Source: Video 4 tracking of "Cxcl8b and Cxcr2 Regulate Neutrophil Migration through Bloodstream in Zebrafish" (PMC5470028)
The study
The authors cut the tail of anaesthetised zebrafish embryos (56–58 hpf), either mildly (fin only) or severely (including a little caudal muscle), and test what the chemokines Cxcl8a and Cxcl8b and the receptor Cxcr2 do in neutrophil migration.

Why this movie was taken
It belongs to the Cxcr2 inhibition experiment, most likely as the control with severe damage and no inhibitor. Tg(BACmpx:GFP)i114 embryos have green neutrophils; vessels are not labelled. The view is described as a zoom of the caudal vein/caudal hematopoietic tissue. Coloured arrowheads, added by the authors, mark tracked neutrophils in the vasculature. Single panel, stereoscope imaging, 57 frames; the printed clock runs from 00:00:00 to 00:04:55, about 5 s per frame. Time after injury and scale are not given.

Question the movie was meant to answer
Do neutrophils travel through the vasculature during the recording after severe damage, and how many?

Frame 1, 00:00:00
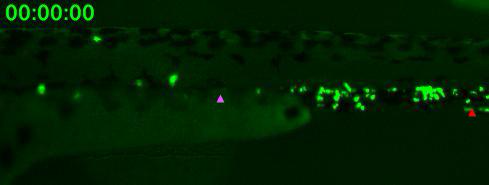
This is the trunk and anterior tail of a zebrafish embryo at about two and a half days, with mpx-driven GFP reporting neutrophils. Most of them are packed into the caudal hematopoietic tissue, the blood-forming niche around the caudal vein that begins just behind the end of the yolk extension. There they sit in dense clusters, while only a few are scattered over the trunk and yolk, and one lies near the dorsal margin. Known anatomy sets the routes: the dorsal aorta carries blood tailward, and the caudal vein returns it headward into the posterior cardinal vein above the yolk extension. Neutrophils can crawl through tissue or, once released into the lumen, ride this flow.

Cxcl8 chemokines acting through Cxcr2 can mobilise neutrophils from the niche. The experiment asks whether severe tail damage, beyond this field, puts them into circulation, and whether that needs Cxcr2. This is probably the uninhibited control.

At the start, the niche still holds a large reserve. The authors mark one position at the ventral side of the caudal tissue, beside elongated GFP signals that may be cells blurred by flow, and another above the yolk extension, where no distinct cell is resolved. With vessels unlabelled, one frame cannot separate circulating from resident cells.

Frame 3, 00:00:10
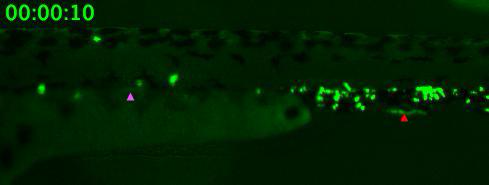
At least two neutrophils are moving through the vasculature toward the head. One slides along the ventral edge of the caudal hematopoietic tissue as a drawn-out mpx:GFP signal and passes beneath the dense cluster. Direction and position fit venous return in the caudal vein, although the vessel is unlabelled.

The signal spans several cell lengths, and its successive positions lie nearly end to end, so it is probably the cell's path smeared over a long exposure rather than a stretched cell. By the printed clock it covers roughly one to two cell widths per second. That is far faster than neutrophils crawl through tissue, yet slow for free flow, so wall contact or sluggish circulation could be holding it back.

The second tracked neutrophil advances headward above the yolk extension at a similar pace. It shows only as a soft, faint smear that travels with its marker, so it probably lies deeper or out of focus, in the posterior cardinal vein. The clusters and scattered trunk neutrophils stay put, as does a signal at the tailward edge, so not every bright ventral signal noted earlier is circulating. No release from the niche is visible.

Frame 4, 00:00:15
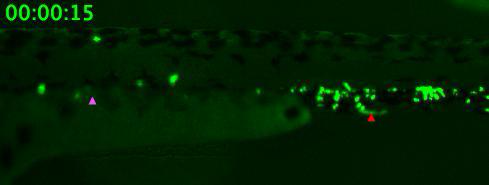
The neutrophil in the ventral caudal vessel is still being carried headward, now passing under the rostral part of the hematopoietic niche. The tail end of its new mpx:GFP streak begins about where the head end of the last one stopped, which strengthens the earlier reading of a cell blurred along its path. The streak is roughly a third shorter, so the cell may have slowed, although its leading end merges with stationary neutrophils and may be partly hidden. It also bends dorsally there, probably following the vein as it rises toward the posterior cardinal vein.

The stationary neutrophils beside its path keep their places. They are probably lodged in the niche tissue or held on the vessel wall, while the passing cell shows no sign of arrest.

The second neutrophil advances a similar distance headward above the yolk extension, as expected for venous return. Its signal is soft but present beside the marker, as two faint patches in line, probably one deep cell smeared along its path. No neutrophil visibly leaves the niche.

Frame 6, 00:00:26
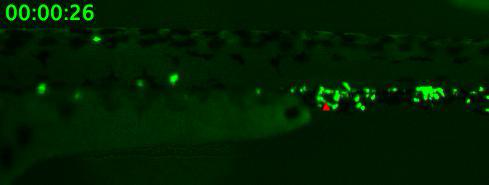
The circulating neutrophil keeps heading rostrally through the niche, but its progress is uneven. At 00:00:21 its long mpx:GFP streak is gone, and a compact extra signal lies against the ventral side of a stationary neutrophil pair, suggesting that it had almost stopped. By 00:00:26 that extra signal has left, the pair remains, and a short new streak rises headward and dorsally between two resident groups in the rostral niche.

The earlier impression of a cell passing without any arrest therefore needs softening. Brief contact with the vessel wall or neighbouring cells could slow it, as could a narrow or slow-flowing channel of the venous plexus; overlap with the residents could also hide part of its path. Either way it detaches or squeezes past within seconds.

The second neutrophil's track advances once more and ends at 00:00:21, over the anterior yolk. Its soft signal is still with the marker there, and by 00:00:26 it has probably reached the most rostral trunk neutrophil, so the cell was not lost to arrest. The resident neutrophils stay in place, with no visible mobilisation.

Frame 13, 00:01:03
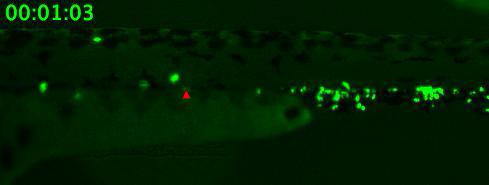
The tracked neutrophil leaves the niche and is probably carried headward in the posterior cardinal vein. At 00:00:31 its mpx:GFP signal joins the ventral face of the most rostral resident group. By 00:00:36 a small separate signal lies just ahead of that group, and the group regains its former outline, so the cell was passing by rather than joining it. Its track then runs above the yolk extension, accompanied by a soft signal that is clearest at 00:00:42 and 00:01:03, probably because the cell is deeper or smeared by flow.

Its steps are mostly longer than at the niche exit, which would fit a cell leaving a narrow plexus channel for a wider vein. They also alternate between short and long in nearly every frame, a regularity that uneven frame timing could produce, so the variation alone is not evidence of wall contact.

The second neutrophil took the same route ahead of it: its soft signal lies beyond the most rostral trunk neutrophil at 00:00:31 and is then gone, so it was carried out of view.

A trunk neutrophil near this route shifts about half a cell width tailward, independently of its neighbours, and its shape changes. This is probably tissue crawling, far slower than transport by blood. The niche reserve looks unchanged.

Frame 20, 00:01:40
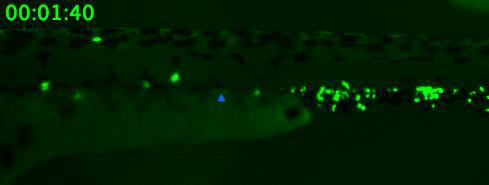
A further tracked neutrophil reaches the venous return after travelling through arterial blood, and most of its route shows. At 00:01:19 a bright mpx:GFP smear runs along the dorsal side of the axial vessels, level with the dorsal aorta. A thin path then rises through the trunk, bends tailward near the dorsal margin and turns down to a bright spot in the upper trunk, which the authors mark. At 00:01:24 a curved streak continues from below that spot to the level of the axial veins. Aorta, intersegmental artery, dorsal longitudinal vessel and intersegmental vein would give this course, the order in which trunk blood is known to flow (PMC10721208), and the two successive frames show the direction.

This neutrophil was therefore already circulating and did not come straight from the niche; when it was released, and whether the injury caused it, is unknown. It then moves headward above the yolk extension as a soft smear, with uneven steps, as expected after drainage into the posterior cardinal vein.

The first cell's track passes the faint mid-trunk neutrophil at 00:01:13 and is farther headward at 00:01:19, still with a faint signal, so it did not stop there. Because the newcomer is in the arterial loop at that moment, these are two different cells. The most rostral trunk neutrophil shifts slightly, probably by crawling. The niche shows no obvious depletion.

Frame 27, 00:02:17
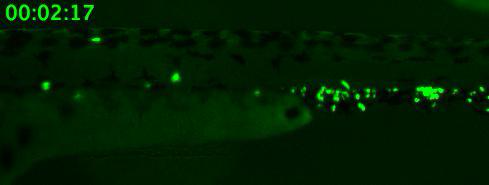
The neutrophil that joined the venous return from the trunk is carried headward along the probable posterior cardinal vein and out of the field, so its slowing by 00:01:40 was not arrest. Its track varies in pace, slowest around 00:01:50 to 00:01:55 and faster again as it passes the most rostral trunk neutrophil. Uneven venous flow or brief wall contact could explain this.

The route is now better supported by the cell itself. Soft mpx:GFP signals lie at the track at 00:01:45 and 00:01:50, and at 00:01:55 a bright streak lies just ahead of it, crossing a dim resident neutrophil that is unchanged afterwards. From frame to frame the pieces continue one another up to the field edge, so they are probably one cell smeared along its path and passing through focus, with no piece left over that would need a second cell.

One dim mid-trunk neutrophil fades and shrinks in outline, probably by changing shape or moving deeper. The niche clusters show only small shape changes, with no visible release.

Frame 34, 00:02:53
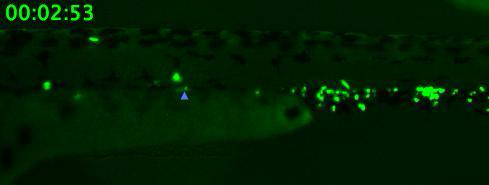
Another neutrophil arrives through the arterial circulation and joins the venous return. At 00:02:33 a faint row of mpx:GFP beads runs along the trunk at the level of the dorsal aorta, and a thin streak rises from it above the rostral niche. At 00:02:38 the path continues near the dorsal margin, runs headward and curves down to the axial veins, ending in a small extra signal beside a dim resident neutrophil. The two frames together give the direction: tailward in the aorta, up an intersegmental artery, along the dorsal longitudinal vessel and down an intersegmental vein. The beads are widely spaced, as heartbeat-driven surges would produce, and the whole trunk is crossed within about one frame. Arterial transport is thus far faster than the venous return. The resident is unchanged afterwards, so the newcomer was passing.

The cell then moves headward above the yolk extension at roughly half to one cell width per second, slower in the middle, as a soft smear that sharpens at 00:02:53 below the brightest trunk neutrophil. A compact spot touching that smear was already faintly present at 00:02:48, before the tracked cell arrived, so it is probably a separate neutrophil.

This second passage through an arterial loop strengthens the view that some tracked cells are already circulating, although the same cell could have recirculated. The dim mid-trunk neutrophil stretches and shifts about a cell width tailward, so crawling fits better than loss of focus. The dorsal neutrophil creeps slightly headward. The niche shows no visible release.

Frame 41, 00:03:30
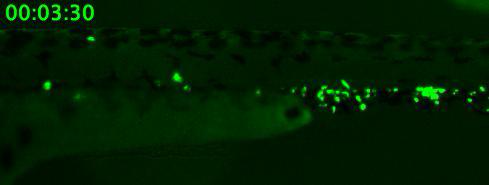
The neutrophil that came through the trunk loop is carried headward along the probable posterior cardinal vein and out of view, without lasting arrest. Its track slows around 00:03:04 and then speeds up. Its mpx:GFP is spread into a barely visible smear for much of the way, and is clearly resolved at 00:03:20, as signals beside the track just beyond the most rostral trunk neutrophil. By 00:03:25 these are gone and no track follows, so passage through this vein is intermittent.

The compact cell below the brightest trunk neutrophil stays there after the tracked cell has passed. It brightens within half a minute, too fast for new GFP synthesis. It is probably a neutrophil crawling into focus or rounding up; a cell newly held on the vein wall is also possible.

The dim mid-trunk neutrophil continues to crawl tailward, by about another half cell width. The dorsal neutrophil shortens as it creeps headward, as if retracting its rear. The niche reserve shows no clear loss.

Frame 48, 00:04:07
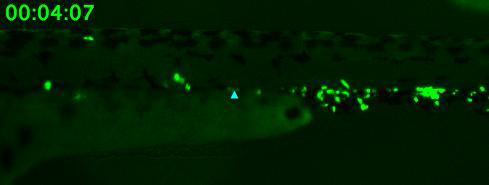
Another neutrophil reaches the venous return after about half a minute without a tracked cell, and this time its whole trunk loop shows in one frame. At 00:04:02 faint mpx:GFP lies at the level of the dorsal aorta, a streak rises through the trunk above the rostral niche, runs headward along the dorsal side and curves down to the axial veins. This is the same course as the previous passage: aorta, intersegmental artery, dorsal longitudinal vessel and intersegmental vein. The continuous path fits one cell that came in arterial blood and crossed the loop within one frame interval, although separate cells cannot be excluded. The track begins beside the dim resident neutrophil and advances at just under one cell width per second by 00:04:07, much slower than in the loop. The resident is unchanged.

The brightest trunk neutrophil extends a lobe tailward and ventrally, toward the small cell below. That cell stays put and brightens further, as expected for a crawling or wall-held neutrophil. The dim mid-trunk neutrophil crawls most of a cell width tailward, toward this pair. The dorsal neutrophil lengthens again as it creeps headward, suggesting alternating extension and retraction. The niche shows no clear release.

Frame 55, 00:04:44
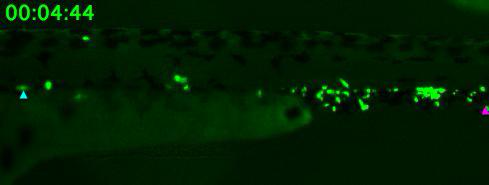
Two neutrophils are in the circulation at once, one in the vein and one probably in the artery. At 00:04:12 an unmarked beaded mpx:GFP streak lies along the dorsal side of the niche at the level of the dorsal aorta, faint over the trunk and brighter toward the tailward edge, and in the next frame it is gone. A single streak gives no direction, but aortic blood runs tailward, and the brighter, closely spaced beads there suggest the cell slowed as it passed the niche on its way into the tail.

Meanwhile the neutrophil from the trunk loop is carried headward along the whole visible stretch of the probable posterior cardinal vein, again without lasting arrest. Its track is slower until 00:04:18 and fastest around 00:04:23 and at the end. Soft signals accompany it below the brightest trunk neutrophil, and at 00:04:44 the cell appears as a short bright streak beyond the most rostral one, confirming the route.

At the same time the authors begin a track at the ventral, tailward edge of the niche. A new signal has joined the small resident there, but movement is not yet shown.

The dorsal neutrophil holds its front and retracts its rear after 00:04:23, consistent with crawling. The small cell below the brightest trunk neutrophil dims and shifts slightly headward, favouring crawling over firm wall arrest. The niche shows no clear release.

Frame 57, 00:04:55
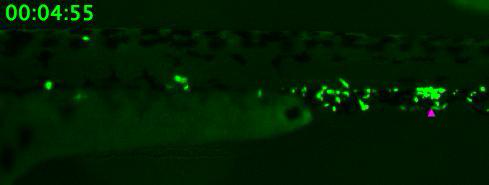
A further neutrophil is being carried headward in the probable caudal vein, so the track begun at the tailward edge of the niche is a real passage. By 00:04:49 its mpx:GFP signal is a thin ventral streak reaching almost to the dense cluster; at 00:04:55 broken streaks continue beneath it, roughly end to end. The pace, again about one to two cell widths per second, resembles the first cell's. The smear is brightest beside a small resident under the cluster, so the cell may have lingered there, or a second cell may contribute. The edge signal remains and is probably a separate, resident cell. The newcomer could be the neutrophil that passed along the aorta at 00:04:12, returning from the tail about half a minute later, but the link is a guess.

The trunk-loop neutrophil slows to a small spot, then disappears near the field edge, leaving the field or focus.

Six tracks and one unmarked aortic passage in five minutes show neutrophils circulating, although recirculation means fewer individuals are possible. The niche shows no clear depletion, so injury-driven release and dependence on Cxcr2 need comparison embryos.

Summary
Neutrophils in this embryo form two populations: a large resident reserve in the caudal hematopoietic tissue, and a few cells carried by blood. Vessels are unlabelled, so routes are inferred from position and direction. At 00:00:00–00:00:36 one mpx:GFP neutrophil passes headward along the probable caudal vein, nearly stops beside residents at 00:00:21, then leaves the niche and is followed above the yolk extension, probably in the posterior cardinal vein, until 00:01:19. A second, softer cell runs ahead of it in that vein and leaves view after 00:00:31. Three later cells come through arterial blood: at 00:01:19–00:01:24, 00:02:33–00:02:38 and 00:04:02 their smears lie at aortic level, rise through the trunk, run along the dorsal side and descend to the axial veins, as an intersegmental artery, dorsal longitudinal vessel and intersegmental vein would carry them (PMC10721208). An unmarked cell passes along the aorta above the niche at 00:04:12, and at 00:04:49–00:04:55 a neutrophil returns beneath the dense cluster. No tracked cell is seen to arrest lastingly. Venous pace varies, but steps often alternate with frame number, so uneven frame timing may contribute. Meanwhile trunk neutrophils crawl: most shift about one to one and a half cell widths in five minutes, and a dim mid-trunk one moves about four cell widths tailward. The niche shows no clear depletion or release.

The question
Yes: neutrophils travel through the vasculature. The authors' arrowheads give six tracks in just under five minutes; all drain headward, three of them after travelling through the arterial side. All six have cell signal behind them, the second only a soft smear. At least one more passage, in the aorta at 00:04:12, is unmarked. These counts are passages, not individuals. At least two different cells circulate at once, at 00:00:00–00:00:26, 00:01:19, 00:04:12 and 00:04:44–00:04:49, but others could be the same cells recirculating, and fast or deep cells could be missed. The movie therefore answers partly: clearly for travel, approximately for number. It cannot show that severe damage caused this traffic or that Cxcr2 is needed. In other work, uninjured larvae had almost no circulating neutrophils and tail-cut larvae about eleven at six hours (PMC7604347), which makes injury a plausible cause. A companion recording of another embryo, probably from the same experiment, carries a single track, but its treatment is uncertain and one embryo each proves nothing.

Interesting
1. Three of six tracks come through arterial loops, not straight from the niche. Those cells were already circulating, so passages overestimate fresh release. Confidence is fairly high for the route, since successive frames show its direction in two of the three, but vessels are unlabelled. Photoconverting niche neutrophils in a vessel-reporter line, with faster imaging, would separate new release from recirculation.

2. The first neutrophil nearly stops beside a resident pair at 00:00:21, then moves on by 00:00:26. This could be transient adhesion, or delay in a narrow venous channel. Confidence in the slowing is moderate, in adhesion low. High-speed confocal imaging with labelled endothelium and red cells, with and without selectin or integrin blockade, would test this.

3. A small neutrophil becomes visible below the brightest trunk neutrophil from 00:02:48 and stays; by 00:04:55 the larger cell has reshaped toward it and the two nearly touch, while the dim mid-trunk cell has crawled tailward toward them. They could be gathering, one could be leaving a vein, or all could be crawling independently along the axial vessels. Confidence in an interaction is low. Longer three-dimensional imaging with labelled vessels would distinguish these.

